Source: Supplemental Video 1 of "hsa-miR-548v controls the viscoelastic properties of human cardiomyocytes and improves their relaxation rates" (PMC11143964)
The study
The authors transfect a library of 2,565 human microRNA mimics into cardiomyocytes derived from human induced pluripotent stem cells, film them, and measure contraction and relaxation by motion analysis, looking for microRNAs that alter relaxation.

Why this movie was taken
It is cited as an example of the screening recordings, from which optical vector flow analysis computes movement. The cells are commercial iCell Cardiomyocytes² grown as a 2D monolayer on fibronectin in 384-well plates. Screening wells were filmed 72 h after transfection, at 37°C and 5% CO2. Single bright-field panel, no fluorescent marker, 500 × 500 pixels (binning 2). The methods give 10 s recordings at 37 images per second; this file has 355 frames, of which only about 50 appear distinct. No clock, label or scale bar is visible in the frames shown. The caption does not say which microRNA or control this well received, nor how it differs from Video 2, so the treatment is unsure.

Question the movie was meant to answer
What movement, if any, do the cells show over the recording, where in the field, and with what timing?

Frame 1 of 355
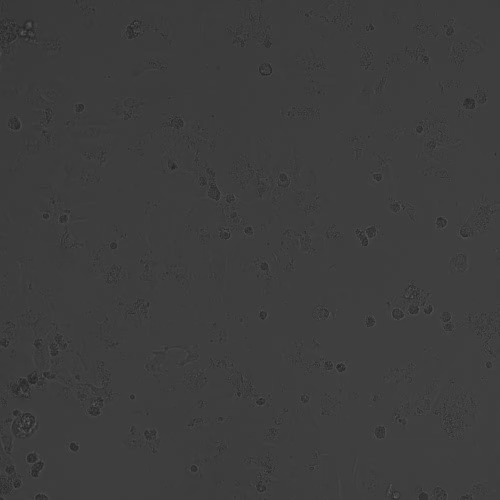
These human iPSC-derived cardiomyocytes have spread into a thin sheet on fibronectin, and such cells normally beat spontaneously. In cardiomyocytes generally, an action potential opens L-type calcium channels, the entering calcium releases more from the sarcoplasmic reticulum through ryanodine receptors, and calcium-bound troponin lets myosin pull on actin. Relaxation needs calcium cleared, mainly by SERCA and the sodium-calcium exchanger, cross-bridges to detach, and titin and other elastic elements to restore length. Gap junctions pass excitation between neighbours, so a connected sheet tends to contract together. A microRNA mimic loaded into Argonaute represses many transcripts, and 72 h should let protein levels shift enough to change these steps; which mimic or control this well received is unknown.

Here the cells are so flat that they barely refract light. Granular patches, probably organelle-rich cytoplasm around nuclei, mark many cell bodies, while most borders stay invisible, so continuity of the sheet cannot be judged. Scattered round, dense bodies, single or clustered, are probably dead or poorly attached cells resting on the layer; they could serve as passive markers if the cells beneath them pull. A single frame cannot show whether the sheet is relaxed or contracting, so this is only the positional reference.

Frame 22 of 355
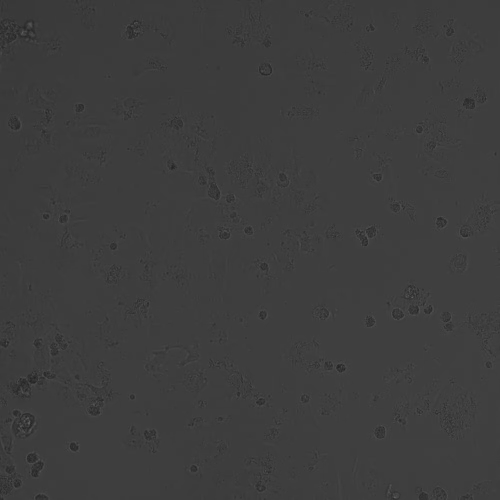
The cardiomyocytes rest for about half a second and then begin a beat. Around 0.5 s, if playback is near real time, round bodies lying on granular cells start to shift together, and by the end of this stretch they have covered about three quarters of their excursion. In the central patch, bodies on opposite sides move toward the granular cells between them, and the clump at the lower edge is drawn toward the sheet's interior. That is how bodies should move when cells beneath them shorten. Bodies lying apart from granular cells hardly move, so the plate is not drifting. The excursion is small, at most about a tenth of a round body's width, probably because the cells are flat and held to a stiff plate.

An action potential has probably just spread through the cells, and calcium released from the sarcoplasmic reticulum is letting cross-bridges pull. In other iPSC-derived cardiomyocytes, contraction starts only after the calcium rise has begun (PMC5754453). The preceding stillness was diastole, with low calcium and a membrane drifting toward threshold.

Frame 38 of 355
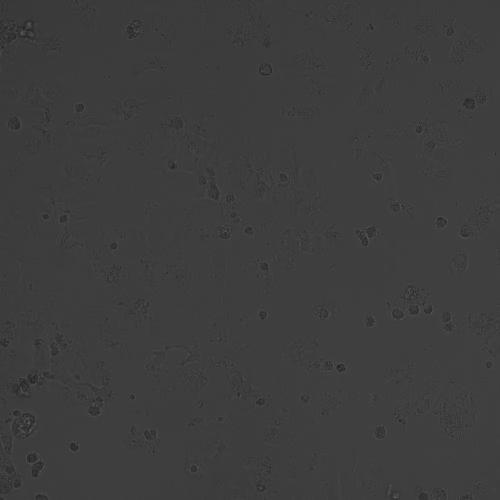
The cardiomyocytes reach the peak of the beat, hold it, and begin to relax. Bodies on the granular cells are furthest displaced at about 0.65 s if playback is near real time, some 0.15 s after the beat began. They ease back slowly while tension is held, then return quickly, and by the end about half the excursion is gone. The crisper lines in the granular cells probably belong to the same beat, as flat cells thicken and wrinkle, although compression also changes texture.

The slow first part of the return probably reflects calcium and cross-bridges still sustaining force. The faster part should follow as SERCA and the sodium-calcium exchanger clear calcium, cross-bridges detach, and elastic elements restore length. Calcium itself is not visible here.

Relaxation is not uniform. The clump at the lower edge and bodies at one side of the central patch have already returned while the main central cluster is still displaced. Those cells may relax sooner, or stronger neighbours that are still contracting may be stretching them back.

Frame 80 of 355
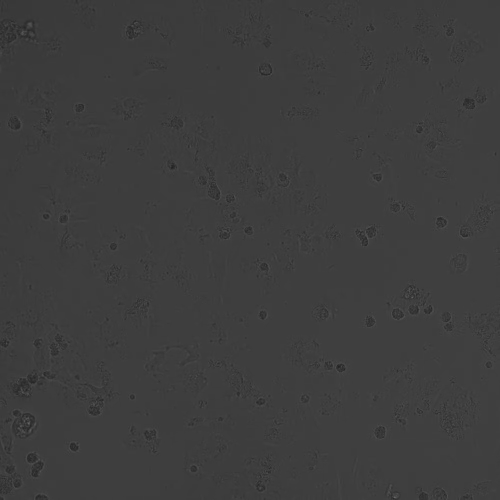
The cardiomyocytes finish relaxing, rest, and begin a second beat. The displaced bodies are almost back in their starting places by about 1.3 s, if playback is near real time, and the cells then lie still for roughly 0.75 s. Near 2.1 s the same bodies move again in the same directions, reaching about three quarters of their excursion by the end. The repeat confirms that the first movement was a contraction and not an image artefact.

The two upstrokes are about 1.6 s apart, or some 38 beats per minute, within the ordinary range for iPSC-derived cardiomyocytes. During the pause, calcium is probably low while pacemaker current and the exchanger's inward current bring the most excitable cells to threshold. Bodies far apart in the sheet start within one or two frames of each other, about 50 ms, so excitation reaches all the visible beating cells quickly, probably through gap junctions. Images at this rate are too slow to follow the wave itself.

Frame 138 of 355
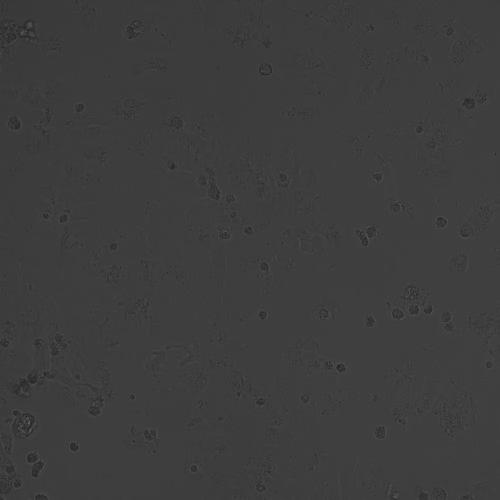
The cardiomyocytes complete their second beat and start a third. Bodies on the granular cells peak near 2.2 s if playback is near real time, stay pulled in for about a third of a second, and are half returned near 2.6 s. The return then slows to a small creep before the cells rest. At the very end, around 3.7 s, the same bodies move again and have covered about half their excursion.

The third upstroke follows the second by about 1.6 s, almost the same gap as before, so the pacemaker is steady. The shape also repeats: a quick shortening, a held phase, and a faster return with a slow tail. The held phase probably follows the long action potential and calcium transient of these immature cells. The tail could come from residual calcium and slow cross-bridges, or from viscous recoil. Each beat leaves the bodies close to where they began, so the cells regain nearly their full resting length before the next excitation.

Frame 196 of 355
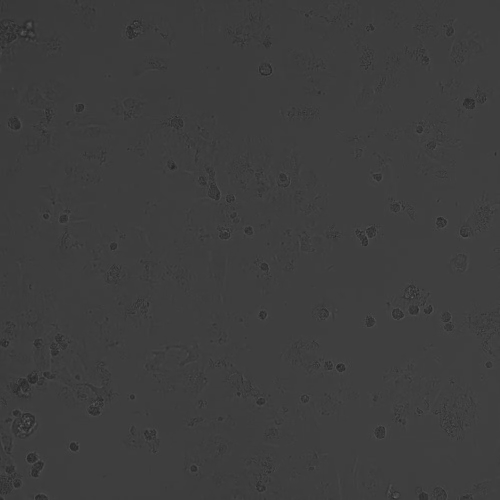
The cardiomyocytes carry through the third beat, relax, and are just starting a fourth. Bodies peak near 3.8 s if playback is near real time, are half returned near 4.2 s, and then rest for almost a second. At the end, around 5.3 s, they have begun to move again and have covered about a third of their excursion.

The rhythm remains near one beat every 1.6 s, and each upstroke appears across the field within about 50 ms. No patch beats on a rhythm of its own, which fits one shared excitation better than separate pacemakers.

The pull, by contrast, is patchy. Cells in the central patch, beside the dense clusters near the sheet's lower corner and around the curved edge displace their bodies each time. Many bodies on the smoother, emptier ground between granular cells stay still. Those bodies probably lie where there is little contracting cytoplasm, or over parts of cells held by adhesions.

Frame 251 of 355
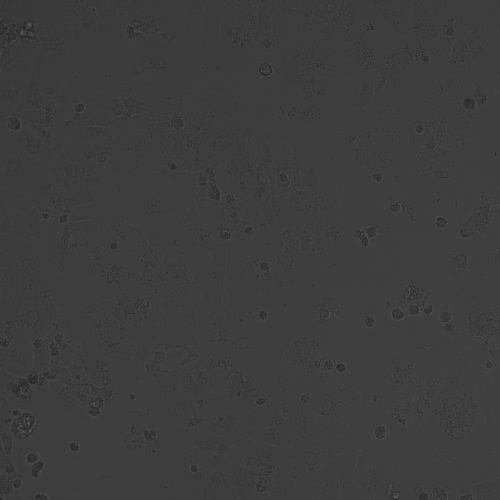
The cardiomyocytes complete a fourth beat and return to rest. Bodies on the granular cells peak near 5.4 s if playback is near real time, are half returned near 5.8 s, and settle by about 6.1 s. From upstroke to half-return takes about 0.46 s, much as in the earlier beats, so calcium clearance and force decay appear steady from beat to beat.

The cells then stay in diastole to the end of this stretch. Faint edges and granules sharpen across the whole sheet in the last image, but the bodies are not pulled together, so that change is a compression refresh and not another contraction.

The clearer texture shows thin, long borders running between some granular patches. Flat cytoplasm therefore probably fills more of the apparently empty space than I could tell at the start, and could carry excitation between the beating patches. Bright-field alone cannot show whether those cells are coupled.

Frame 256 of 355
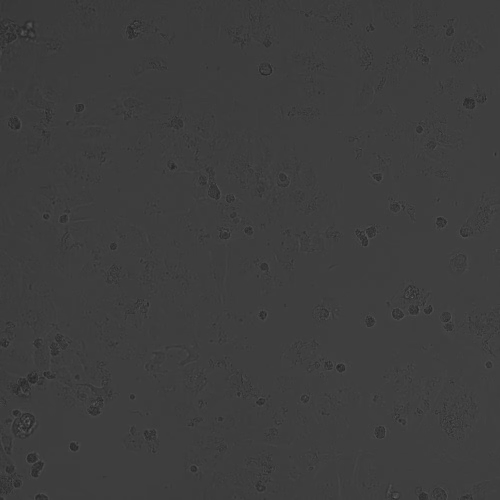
The cardiomyocytes go from rest into the upstroke of their fifth beat. The bodies are still for the first images, start to move near 6.9 s if playback is near real time, and cover about two thirds of their excursion within the last two or three images. In the central patch they again converge on the granular cells between them. The clump beside the granular cells at the lower edge is drawn toward the sheet's interior, and bodies in separate patches join within a frame or so.

Shortening this fast, most of it in under 0.1 s, fits a synchronised release of calcium that lets many cross-bridges attach at once. It follows the fourth upstroke by about 1.6 s, so the rhythm has not slipped. The loss of crisp texture at the same moment probably comes partly from the moving, thickening cells, on top of the compression change just before.

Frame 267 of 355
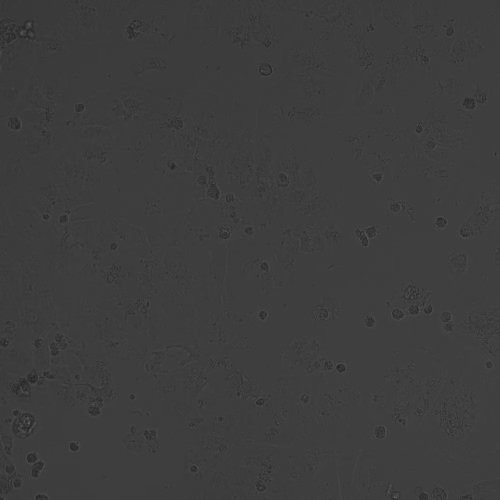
The cardiomyocytes reach the peak of their fifth beat and hold it. Bodies in the central cluster finish moving toward the granular cells by about 7.0 s if playback is near real time. By the end most sites keep about nine tenths of their excursion, so the cells are still shortened some 0.3 s after the beat began. Isolated bodies across the sheet stay put.

Held shortening of this kind is expected while calcium remains high enough on troponin for cross-bridges to keep cycling. The slight early loss may mean that calcium is starting to fall.

One group behaves differently. The bright cluster at the sheet's upper corner makes a brief twitch and has already come back while the central cells are still contracted. Its cells may have a shorter calcium transient, or may be pulled back by neighbours that are still shortening.

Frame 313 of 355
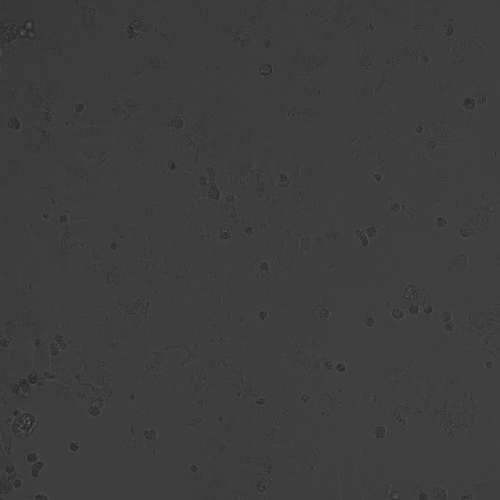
The cardiomyocytes relax from their fifth beat and pass through a full resting phase. The bodies in the central cluster swing back away from the granular cells, with about half the return complete near 7.4 s and nearly all of it by 7.6 s, if playback is near real time. The granular cells lose their streaked look as they lengthen. Isolated bodies elsewhere keep their positions.

This return is the movement that carries the screen's readout. SERCA and the sodium-calcium exchanger are presumably lowering calcium, cross-bridges are letting go, and stretched elastic elements are pushing the cells back to length. From peak to half-return takes roughly 0.35 s, like the earlier beats.

The cells then rest for about 0.9 s with no extra twitch in any tracked patch, so there is no sign of an aftercontraction from spontaneous calcium release. They are at, or just reaching, the start of the next excitation at the end.

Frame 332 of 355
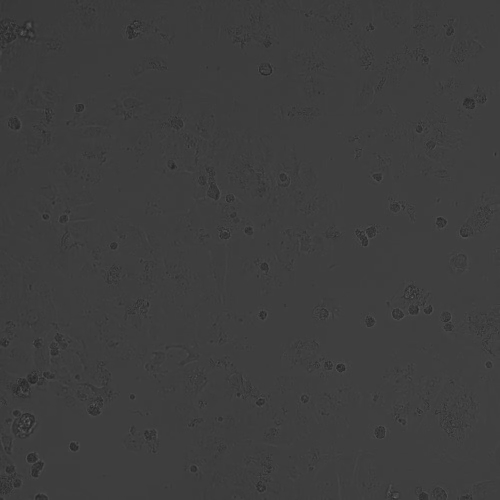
The cardiomyocytes make their sixth beat and are well into relaxing from it. Bodies begin to move around 8.45 s if playback is near real time, peak after about 0.12 s, hold, and start back near the end. This upstroke also follows the last by about 1.6 s, so six beats have come at nearly even intervals.

The end of this stretch separates early from late relaxers. The clump at the lower edge had lost most of its displacement about 0.1 s earlier, and bodies beside the dense clusters near the sheet's lower corner are now mostly back. The main central cluster still keeps more than two thirds of its excursion. The same sites were early or late in previous beats, so the difference is probably a stable property of the local cells or their mechanics: how quickly they clear calcium, how stiffly they are anchored, or how strongly neighbours pull on them.

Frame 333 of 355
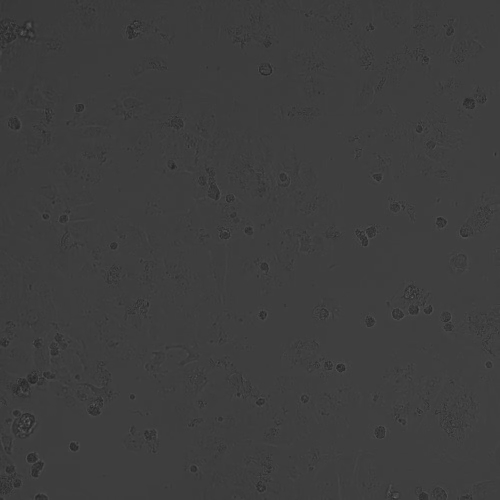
The central cardiomyocytes are caught in the fast part of relaxation. In this single step, about 27 ms if playback is near real time, bodies around the central patch move back outward from the granular cells and lose roughly a fifth to a half of the displacement they still had. Bodies beside the dense clusters near the lower corner and at the lower edge hardly change, because they had already returned. Isolated bodies stay still.

Cells in the centre are therefore lengthening now, probably because calcium has fallen far enough for many cross-bridges to detach while elastic elements and neighbouring cells pull them back to length. Compression may release small shifts in jumps, so this one step should not be read as an exact relaxation speed. Some displacement remains in the central patch, so relaxation there is not complete.

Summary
The cardiomyocytes beat six times, regularly and almost together, in about 9.6 s if playback is near real time. Each beat probably begins when an action potential releases calcium and cross-bridges pull. Bodies lying on granular cells then shift by up to about a tenth of their own width and return as the cells relax. The movements are small because the cells are flat and attached to a stiff plate, so they are easily mistaken for stillness.

The upstrokes come near 0.5, 2.1, 3.7, 5.3, 6.9 and 8.5 s (frames 20, 79, 137, 196, 255 and 314), one every 1.6 s. Shortening takes about 0.12 s and is held for roughly a third of a second. A quick return follows, with a slow tail, and the cells rest for 0.7 to 1 s before the next beat. They are relaxed again when the movie ends, before a seventh beat is due.

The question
The movie answers this for the movement itself. The cells show regular contractions at about 38 per minute. Upstrokes are about 58 or 59 frames apart, and each spreads across the field within about 50 ms, too fast to follow at this image rate. From upstroke to half-return takes about 0.46 s at most sites, and from peak to half-return about 0.35 s.

Of 82 tracked features, mostly round bodies, about 47 move clearly in time with the beats, while about 29 stay essentially still, mainly on smooth ground away from granular cells. The strongest movement is in the central patch, where bodies converge on the cells between them, and at the left margin, the clusters near the sheet's lower corner, the curved edge and the lower edge. The still bodies exclude plate drift. Each frame differs from the last, but compression releases small shifts in steps, so times are good to a few frames only. The movie cannot show a microRNA effect, because the treatment is unknown.

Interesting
1. Cells start together but do not relax together. A cluster at the upper corner is back within about 0.15 s and the lower-edge clump within 0.3 s, while the central cluster takes nearly 0.5 s. The order repeats in all six beats, so confidence in the pattern is high. The cause is a guess: faster calcium clearance, or passive stretch by neighbours still contracting. In another sheet made from the same commercial cell type, relaxation was fastest near the centre, and its authors suggested that passive stretch may contribute (PMC7511828). Calcium imaging with traction force microscopy would separate these explanations. A whole-well average would blur this difference.

2. Excitation seems well shared although the visible pull is patchy. In sheets of the same cell type paced at 1 Hz, conduction was about 0.2 m/s (PMC7511828), quick enough to look simultaneous here. Faint flat cytoplasm between granular patches could carry it. Confidence is moderate, and voltage imaging with connexin-43 staining would test it.

3. Many round, dense bodies rest on the layer, and toward the lower right a broad, very spread cell or small group hardly moves at its granular centre. A mark on its pale margin shifts toward it with each beat. The centre of a shortening cell would stay still in this way, so it may be a contracting cardiomyocyte, but a passive cell tugged by neighbours is possible. The round bodies are probably dead or poorly attached cells. Confidence is low for both identities. Staining for cardiac troponin T, alpha-actinin and vimentin, with viability dyes, would decide.

